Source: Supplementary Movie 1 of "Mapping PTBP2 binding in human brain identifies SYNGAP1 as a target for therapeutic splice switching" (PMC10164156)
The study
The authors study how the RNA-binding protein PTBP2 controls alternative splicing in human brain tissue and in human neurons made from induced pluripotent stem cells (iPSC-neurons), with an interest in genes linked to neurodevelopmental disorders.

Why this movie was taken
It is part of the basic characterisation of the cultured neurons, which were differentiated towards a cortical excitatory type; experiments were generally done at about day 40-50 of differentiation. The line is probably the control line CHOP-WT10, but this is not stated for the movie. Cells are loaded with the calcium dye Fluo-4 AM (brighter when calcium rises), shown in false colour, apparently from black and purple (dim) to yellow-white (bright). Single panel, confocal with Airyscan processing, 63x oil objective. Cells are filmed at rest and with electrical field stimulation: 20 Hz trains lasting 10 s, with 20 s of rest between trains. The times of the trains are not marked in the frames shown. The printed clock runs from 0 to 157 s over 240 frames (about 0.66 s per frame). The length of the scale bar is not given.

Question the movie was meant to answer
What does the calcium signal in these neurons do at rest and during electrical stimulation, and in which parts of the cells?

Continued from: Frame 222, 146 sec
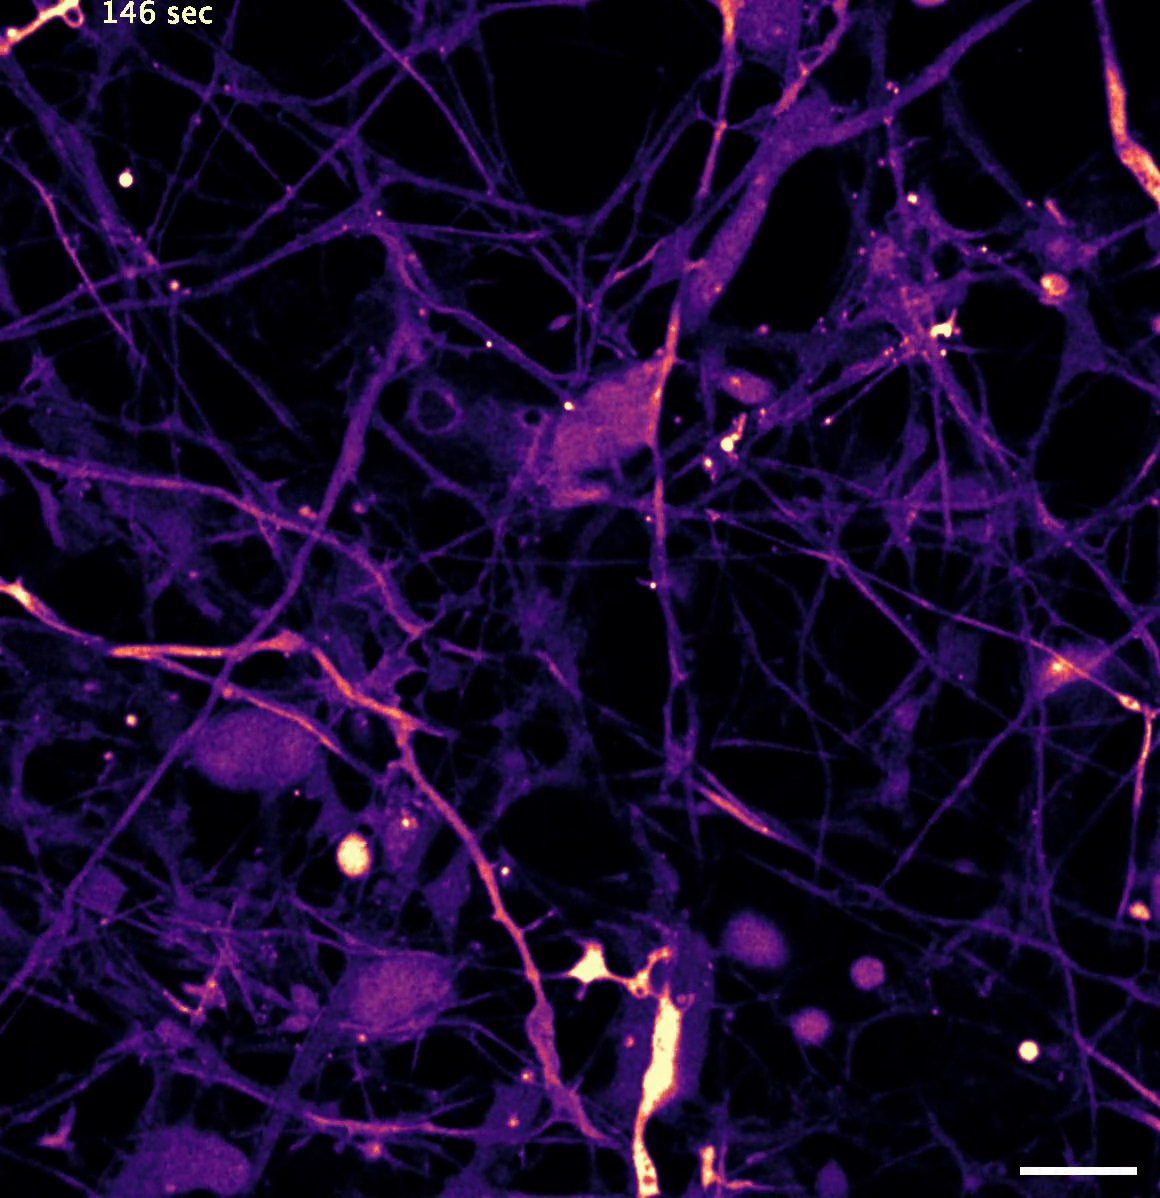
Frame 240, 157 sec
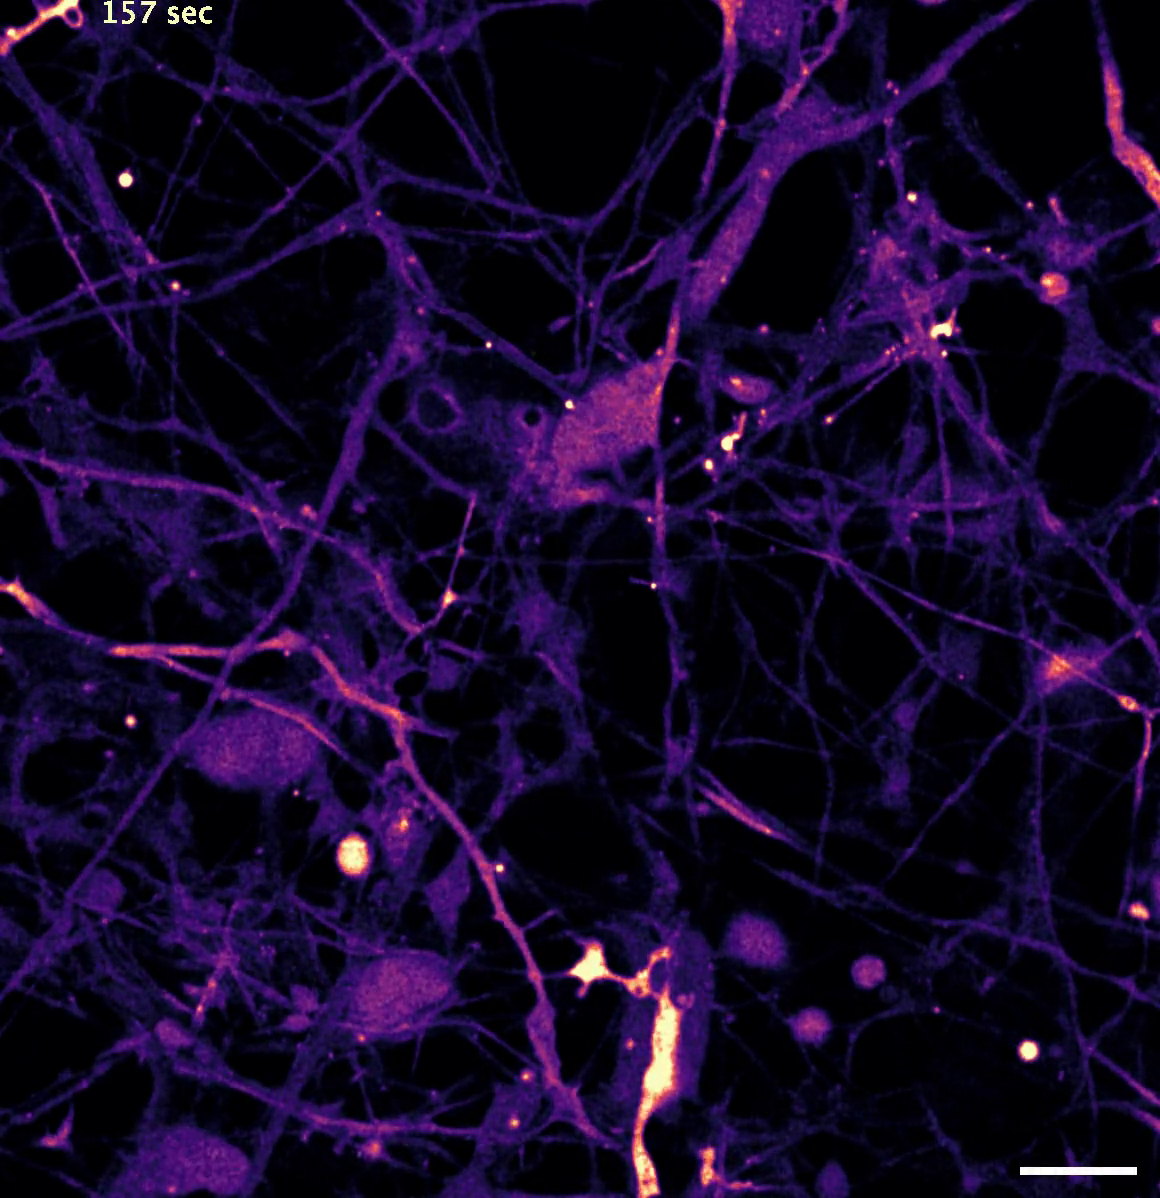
The network stays in its unstimulated state: the thick lower neurite and its branches lose a little more Fluo-4 signal, the large somata stay nearly flat, and no further shared response appears 46 s after the last onset. This supports stimulation having stopped after the fourth response, with slow calcium removal continuing.

One fine neurite now acts alone. Its small swelling, beside the branched cluster, brightens faintly by about 155 s, and by 157 s the swelling and the thin process on both sides stand out from near darkness. Neighbouring neurites do not rise, so a train or focus shift is unlikely. A spontaneous burst of spikes probably admits calcium along it, most visibly in the thicker swelling, though local store release spreading outward could look similar. The recording ends before its clearance can be judged.

The elongated compartment and its exit process look slightly less saturated, perhaps the first sign that removal is overtaking calcium supply almost 60 s after onset, but this last image is noisier.

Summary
Spikes open voltage-gated channels, so neuronal calcium reflects entry during firing against removal by pumps, exchangers and stores. Until about 39 s the network held low, even Fluo-4, with moving organelles. Four shared responses followed, with onsets near 39, 63, 86 and 111 s: the first weak, the next three strong and each rising more steeply than the one before. Each climbed over seconds in many neurites, and the three strong ones began to fade about 8-11 s after onset, as expected if 20 Hz spiking adds calcium faster than it is cleared. The large somata stayed nearly flat. Neurites had not finished clearing calcium when the next response began; after the last, they dimmed slowly and no fifth came.

Three local events kept their own time. A small triangular body flared at 47-51 s and faded. From about 91-97 s a second triangular body, then an elongated compartment, brightened over several seconds and stayed near saturation to the end. At 155-157 s one thin neurite brightened alone. The train timing is inferred, and focus drift contributed to some changes in fine processes.

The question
At rest, calcium is low and mostly steady (0-39 s), with an occasional local rise outside the trains (155-157 s). During the probable trains it rises together in many, but not all, neurites, the small cell's processes and an angular body in the mesh, while large somata barely change. The 69, 89 and 113 s frames show this against 0 s, and the 50 s frame shows the weak first response; the 157 s frame shows substantial recovery.

The movie answers partly. Repetition in the same neurites and the flat somata argue against a global dye or light artefact, but trains are unmarked, onsets recur every 23-24 s rather than 30 s, and the weak first response could be spontaneous. Focus drifts slowly throughout, saturation hides peaks, and axons cannot be told from dendrites.

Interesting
1. Large somata stay nearly flat while neurites respond. The field may excite axons without the somata firing, as brief pulses favour axons over dendrites in rat hippocampal cultures (PMC4506053); or these somata may admit little calcium, buffer it strongly, or belong to cells that are not excitable. The pattern is fairly certain, the cause is not. Patch recording during trains, with tetrodotoxin, calcium-channel blockers and axon/dendrite markers, would separate these.

2. A triangular body and elongated compartment light up in sequence late in one train and stay high for about 60 s. This could be sustained store release and store-operated entry in a glial cell or thin neuron, or failing calcium removal in a damaged one. Fluo-4 AM shows large, slow glial signals in brain slices (PMC11727817). The event is clear; identity and mechanism are guesses. Test with cell-type and viability dyes, and by blocking IP3 receptors or Orai channels.

3. Clearance is unequal, and load carries over. The small cell's long process loses half its rise in about 5-9 s after each strong train, the thick lower neurite in about 20 s after the last. Slow pumping or mitochondrial release could prolong calcium in the thick one, and leftover calcium may explain the steeper later rises, though better spike recruitment could too. Confidence is moderate, because the dye is uncalibrated and focus shifts. Ratiometric imaging with mitochondrial uniporter or exchanger inhibitors would test it.

